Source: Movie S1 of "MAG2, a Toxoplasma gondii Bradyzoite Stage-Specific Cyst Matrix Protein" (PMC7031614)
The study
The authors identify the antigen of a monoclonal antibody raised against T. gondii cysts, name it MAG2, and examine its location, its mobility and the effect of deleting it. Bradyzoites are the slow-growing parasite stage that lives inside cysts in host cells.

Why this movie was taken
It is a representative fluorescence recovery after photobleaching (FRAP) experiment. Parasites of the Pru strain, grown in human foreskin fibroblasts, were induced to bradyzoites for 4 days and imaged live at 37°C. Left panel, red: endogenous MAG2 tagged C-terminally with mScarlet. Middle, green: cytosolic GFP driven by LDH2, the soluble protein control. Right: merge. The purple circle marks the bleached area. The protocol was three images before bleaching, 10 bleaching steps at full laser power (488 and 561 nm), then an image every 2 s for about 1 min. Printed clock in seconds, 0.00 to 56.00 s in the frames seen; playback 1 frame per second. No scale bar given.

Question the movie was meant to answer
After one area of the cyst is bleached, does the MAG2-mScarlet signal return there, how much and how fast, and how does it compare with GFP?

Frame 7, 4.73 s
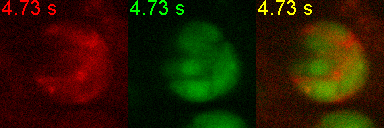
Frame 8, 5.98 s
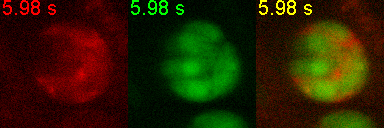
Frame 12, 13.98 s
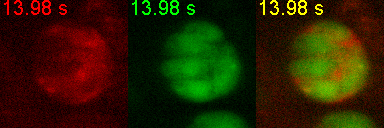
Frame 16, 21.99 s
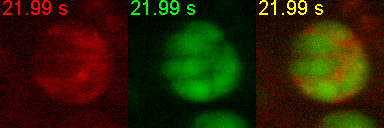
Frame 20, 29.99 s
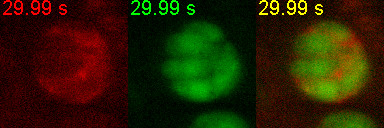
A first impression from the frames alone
Two bleached parasites become unequal in cytosolic GFP, then converge, as if they shared a slow cytoplasmic connection. Seen: the two lobes are about equally bright before the bleach, clearly unequal at 4.73 s (ratio about 0.63 in my earlier measurement), and nearly equal by the end (about 0.91). The adjacent lobe shows only ordinary fading. Most within-lobe refilling is over in seconds, but the upper lobe keeps gaining for tens of seconds, so it has a second, slower supply. Known: earlier work reports that bradyzoites in young cysts are connected in pairs, and this cyst is at day 4. Inference: the two lobes may be a connected pair, perhaps recent sisters, with the third lobe outside that pair. Against this, the lower lobe is already flat while the upper still gains, and no bridge is resolved. Supply from out-of-focus cytosol or slow internal compartments would also work.

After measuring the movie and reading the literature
Bleached parasite refills slowly, not from its neighbour
In the one cyst filmed, two neighbouring Toxoplasma parasites bleached together do become equally bright again, but the brighter one loses too little to have filled the dimmer one, so this does not show a bridge between them and the real source is unknown.

What cannot be tested comes first. This is one cyst, one focal plane and one spot bleach, so the source of any slow refilling cannot be located; no bridge or membrane is imaged.

What is seen is real. Two elongated bradyzoites share the bleach spot. Their GFP ratio, upper to lower, is 0.96-0.97 before, 0.715 just after, and climbs to 0.98 by 56 s, while two unbleached parasites keep their ratio. Part of the inequality is plain geometry: the upper tip was bleached more deeply (0.13 v 0.30 of its start). No repeated frames or saturation explain it.

Convergence alone does not mean exchange. A private link predicts that the brighter parasite pays. In this 1 of 1 pair it does not: from 10-14 s to the end the upper gains 10,000-13,700 grey units while the lower changes by -1,712 to +1,551, depending on which region corrects for fading; it gains under three of four references. A full payment would have cost it 11,767 and half 6,739, easily visible. The early loss in the lower parasite's middle is largely matched by gain in its own tip, ordinary in-cell refilling. A link masked by equal refilling of the lower parasite is not strictly excluded.

Where the upper's slow supply (tau about 24 s) comes from is open. Two measurements limit me. With one fade reference the rest of the cyst loses enough, with the lower lobe, to cover about 70% of the gain; with the two others it gains. And the upper tip fills before its middle, so early redistribution inside that parasite contributes. Sharpness also rises slightly, so small focus change is possible. Cytosol of the same parasite outside the section, or an unseen connected partner, remain the likeliest sources, neither shown.

Of three other GFP movies, one (S4) has a slow gain that survives every reference; S2 is reference-dependent and S5 weak; none shows two separate lobes converging at one another's expense.

The paper shows this same cyst in Fig. 3A but plots only the mean of 21 bleached areas and uses GFP as a soluble control. Pairwise connection of young bradyzoites, days 1 to 6, was shown by FRAP in ME49 (PMC5477499). Even the favourable reading would thus be a known phenomenon in another strain. The useful point is a caution: equal final brightness is not evidence of a bridge. Bleaching whole parasites in 3D would decide.

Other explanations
1. Direct U-L bridge (the reader's reading), about 10%. For: similar final fractions (0.72 and 0.71). Against: L pays at most 17%, and gains under 3 of 4 references. Not strictly excluded: L could be refilled from elsewhere at the same rate.
2. Slow diffusion inside U in the plane, about 15%. For: tip starts far below base and fills first. Against: the base never loses, and total U rises.
3. Diffuse supply from the rest of the cyst in the plane, including other connected parasites, about 10%. For: with T as reference the rest loses 5,295. Against: it gains with the other two references.
4. Focus, tilt or shape drift, about 12%. For: lateral drift of about 1.5 px and slowly rising sharpness. Against: L and T keep their ratio and the gain fits U's outline.
5. Reversible GFP dark state, about 3%. Against: L was bleached at the same time and does not gain; a region of S5 bleached to 0.14 regains only 0.35 to 0.43.

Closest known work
Nearest: PMC5477499 (opened by passages). FRAP of GFP in ME49 bradyzoites: connected two by two from day 1 to 6 in vitro, then progressively disconnected; in tachyzoites recovery takes about 1 min with loss in neighbours. Same: young in vitro bradyzoites, soluble GFP, tens of seconds. Different: there whole parasites were bleached and, in tachyzoites, donor loss was recorded; here Pru, a spot across two parasites, no matching donor. Left as new: only an unproved slow supply in one Pru parasite.
PMC5375643 (opened by passages): single bleached tachyzoites recover in about 20-30 s, dependent on actin.
PMC6372287 (opened by passages): tachyzoite plateau in about 1 min with neighbour loss; no recovery when a whole vacuole is bleached.
PMC6785269 (abstract only): parasites stay connected without a normal residual body.

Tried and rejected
Direct U-L exchange: rejected as the main supply by the budget, jittered ROIs and injected-exchange power test.
Named in-plane donor: right parasite -1,674, junction strip -1,452, cap -144, L -1,084 (T reference, 6 s to end), together about 30% of +14,675; near zero or reversed with the vacuole reference, except the strip at -874.
Proof of an out-of-plane source: failed, since the rest-of-cyst change reverses sign with the reference.
Single mixed compartment in U: rejected for the first 24 s.
Other movies: S4 bleached region +11,803 to +21,505 and a bright region -2,618 to -7,408 over four references; the payment is 12-19% with local references but 63% if the whole cyst is held constant. S2 bleached lobe +1,907 to +5,012, with drift. S5, within one lobe: bright end -1,159 and bleached end +1,093, whole -66, but frame noise is 465-873, so this biological positive control is only suggestive.

